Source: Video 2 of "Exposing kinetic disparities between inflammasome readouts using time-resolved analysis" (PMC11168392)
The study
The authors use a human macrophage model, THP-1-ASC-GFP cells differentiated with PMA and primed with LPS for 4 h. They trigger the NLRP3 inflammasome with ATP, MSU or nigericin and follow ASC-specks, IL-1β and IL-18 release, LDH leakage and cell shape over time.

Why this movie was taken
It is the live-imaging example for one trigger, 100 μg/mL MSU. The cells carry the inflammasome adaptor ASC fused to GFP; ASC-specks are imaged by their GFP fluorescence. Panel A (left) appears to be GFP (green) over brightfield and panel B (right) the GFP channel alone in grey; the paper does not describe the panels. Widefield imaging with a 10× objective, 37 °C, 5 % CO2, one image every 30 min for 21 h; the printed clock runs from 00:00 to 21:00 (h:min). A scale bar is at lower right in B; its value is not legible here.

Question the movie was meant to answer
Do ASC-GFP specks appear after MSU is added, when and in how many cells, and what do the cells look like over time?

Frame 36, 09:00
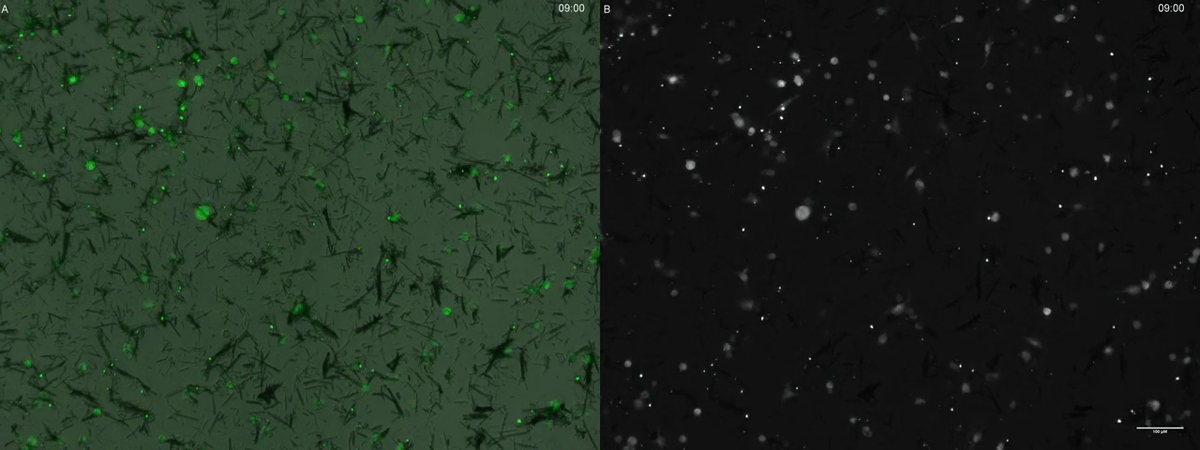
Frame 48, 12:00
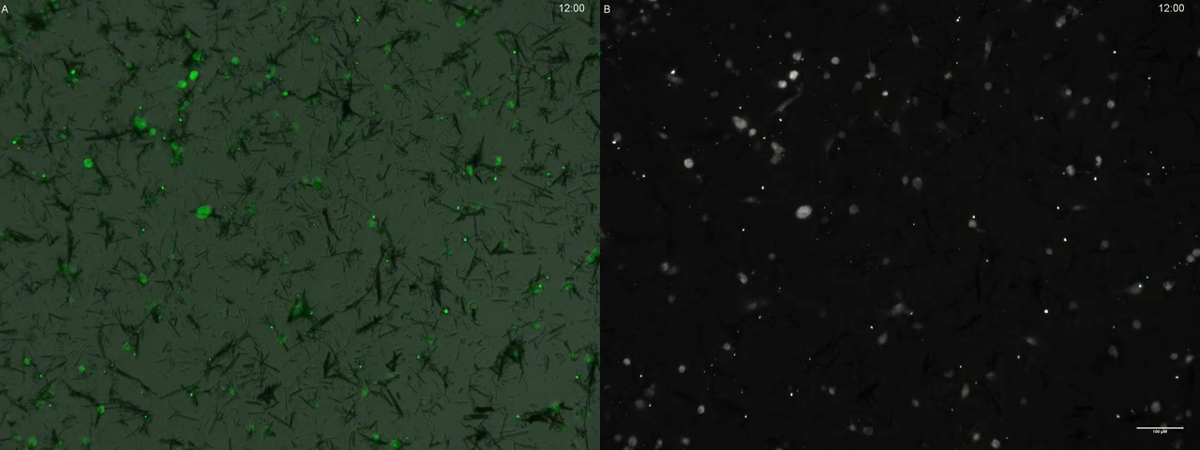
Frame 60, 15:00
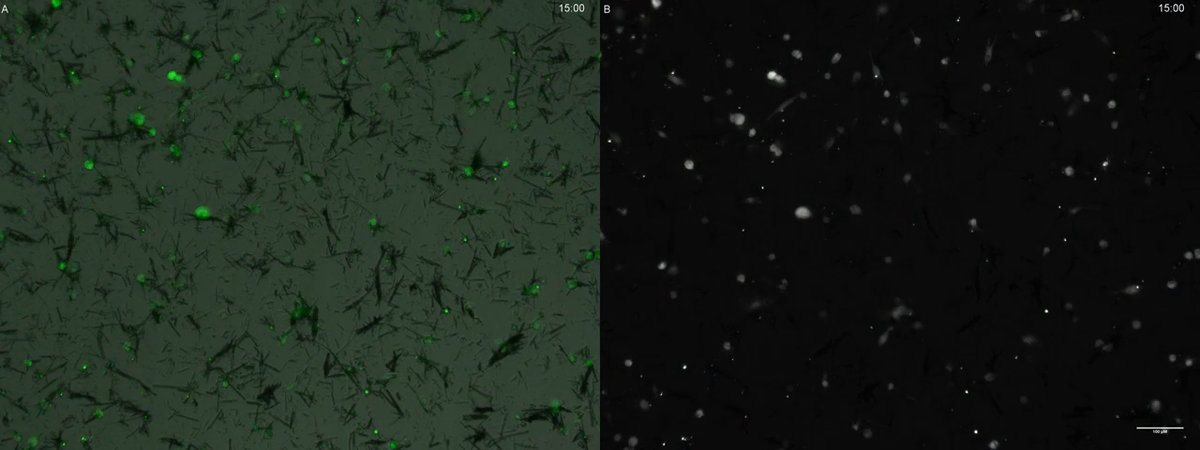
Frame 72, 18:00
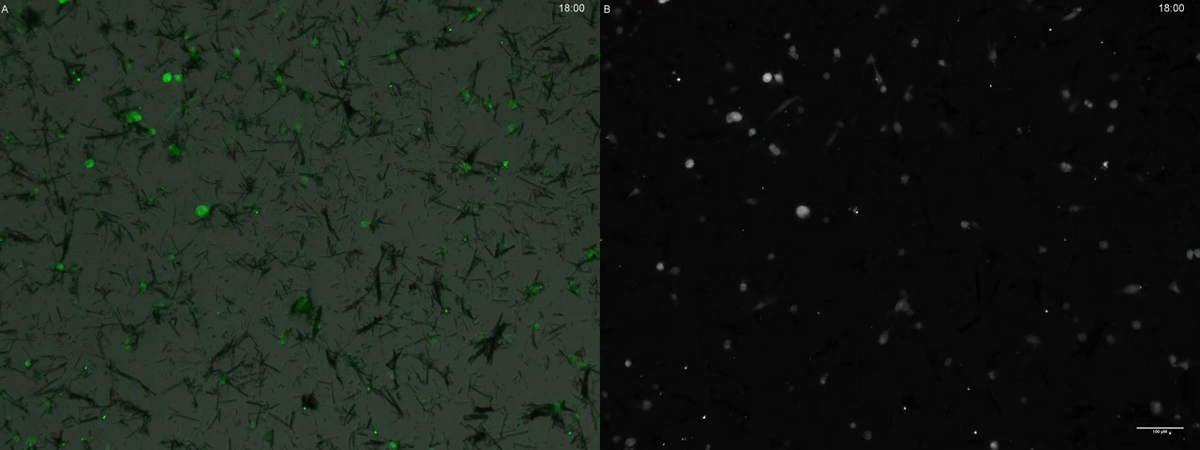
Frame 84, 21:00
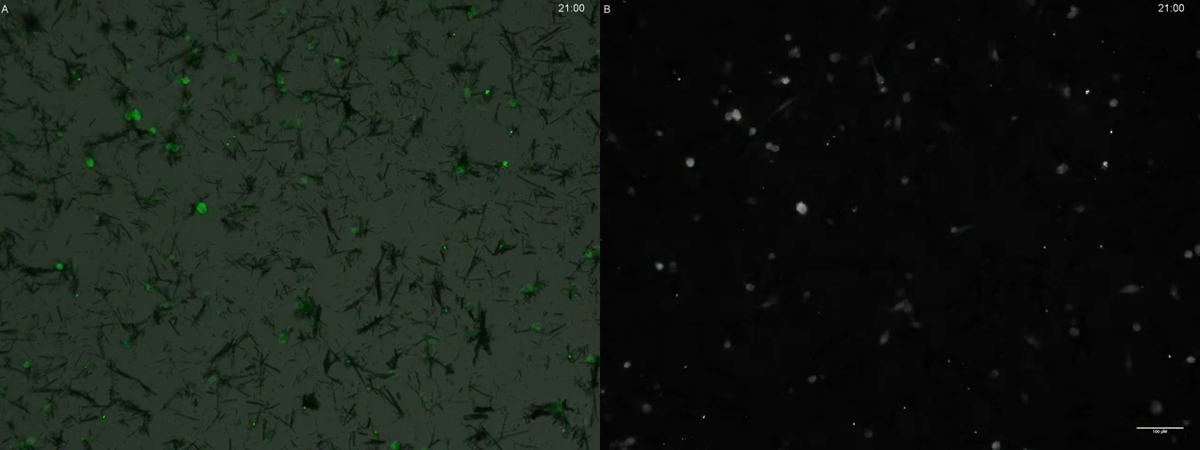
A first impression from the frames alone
A speck lies on a cell with diffuse ASC for hours; the speck is lost but the diffuse signal remains. Seen: from about 09:00–10:00 a bright compact speck sits on or in a needle-bearing patch that also holds clear diffuse ASC-GFP, and the two stay together to about 16:00. From about 16:30 the bright point is no longer evident, while the diffuse body among the needles remains to 21:00. Established: a speck normally drains the cytosolic ASC pool and the cell often lyses. Inference: either a living cell carried or engulfed a neighbour's speck and cleared it, or a speck-bearing cell survived, made new ASC-GFP and disposed of its own speck. The second would be recovery after inflammasome assembly. Two overlapping cells are the simplest rival, and the contact sheets do not resolve them.

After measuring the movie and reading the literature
A dead neighbour's fading speck beside a cell
In the one cell pair examined, the bright inflammasome speck that seemed to be cleared by a macrophage formed in a second cell touching it, stayed at its edge, and faded slowly much as specks lying alone do, so neither recovery nor clearance is shown.

First, the limits: this is one cell pair at 10x, with no membrane dye or depth. Death of one cell and uptake by the other cannot be tested, and the speck's late fading is at the fast end of the range (below).

When a macrophage assembles its inflammasome, diffuse ASC collapses into one speck. The first reader saw a speck on a cell that still held diffuse ASC, then saw it vanish, and proposed clearance or recovery.

Frame by frame, two cells are present from about 04:30 among the urate needles. At 09:00 they are separate peaks 14 pixels apart. Between 09:00 and 09:30 the right, brighter one condenses into a speck and its diffuse light falls from 17 to 3.7, then 1.5. The left, spindle-shaped cell does not drain: 32, 36, 38 across the event and still 27 at 21:00. So one cell's speck lies against another, the first reader's own simplest rival.

The disappearance at 16:30 is not an event. The speck dims gradually and is still visible at the cell's tip to 21:00 once brightened. Clipping and a fixed display range sharpen the apparent loss.

If neighbours cleared specks, contact should speed fading. Overall the target fades at 0.26 per hour; free specks at 0.25 (n=86), contact specks at 0.23 (n=35), p=0.07 in the opposite direction. Matched for birth time, free specks fade at 0.274 (n=25) and contact specks at 0.252 (n=11), p=0.13; small numbers could hide a modest effect. The slow-then-fast shape appears in 34 of 35 bright free specks, and the fraction left after 10 hours is typical (0.098 versus 0.104). Against this, the target's late rate, 0.39, is reached by only 3 of 35 free specks. In the nigericin movie 97 free specks fade at 0.33 per hour, so fading needs no touching cell. Bleaching, quenching and disassembly are not separated.

Speck and cell move together for part of the time (r=0.91, 09:30-15:30), a second speck moves too, and specks lie near diffuse cells more often than chance, 43% against 19%. Adhesion, a needle tether, clustering or uptake could each explain this.

All the paper's figures were opened. Its text says speck loss cannot be assigned to a mechanism, and Fig. 6 shows an MSU speck fading over ten hours. The nearest paper, PMC13139490, measures single-speck lifetimes in the earlier images. Uptake of specks by phagocytes is already described.

Verdict: contact real; abrupt loss not confirmed; recovery not supported in this pair.

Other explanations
1. Speck debris adhered to, or tethered by needles to, the left cell: compatible with the main reading; fits shared motion and the second moving speck. About 0.6. Engulfment proper about 0.12: for, shared motion and above-chance contact; against, speck always at or beyond the tip; not resolvable at 10x.
2. Neighbour speeds speck breakdown: for, the late rate in the top 3 of 35; against, contact specks are not faster, overall (n=35) or matched (n=11). About 0.06. With n=11 a modest effect would be missed.
3. A speck-forming cell survived and cleared its own speck: contradicted in this pair by the separate body that did not drain. About 0.02.
4. Speck left focus or was shaded: the decline is gradual and the spot stays point-like. About 0.05.
5. Display effect: clipping and a background median falling 17 to 6 sharpen the apparent 16:30 loss, but the body dims far less, so the fade itself is real.

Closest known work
PMC13139490 (opened), nearest: same group, previously obtained images; individual ASC-GFP speck lifetimes, medians 4.5 h MSU, 4.0 h nigericin, 2.0 h ATP; warns of quenching, obstruction and focus. Same: single-speck loss. Differs: no neighbour contact in the parts read.
PMC11168392 (source, opened): Fig. 6 single-cell fade.
PMC9174887 (opened by passages): states that extracellular specks are engulfed by phagocytes and seed ASC, citing earlier work.
PMC10328535 and PMC8410019: search summaries only.
Left as new: only the comparison of contact with free specks, a null result.

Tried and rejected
Neighbour-speeded fading: not found, all specks (35 contact, 86 free) or matched birth (11, 25); low power. Dragging: net displacement of late specks 0-5 px free (n=17), 0-9 px contact with 3 of 8 at 8-9 px; suggestive, but linking may swap specks. Of 172 compact specks, 97 were free, 48 contact, 27 between and left out of the comparison. Contact was scored by a brightness disc, not checked cell by cell. Repeated frames: 84 frames hold 43 time points. Drift: about 0.5 px net after the first few time points. The tracker dated the target from 07:00 by linking to the bright cell; onset 09:30 was taken from images and clipping.

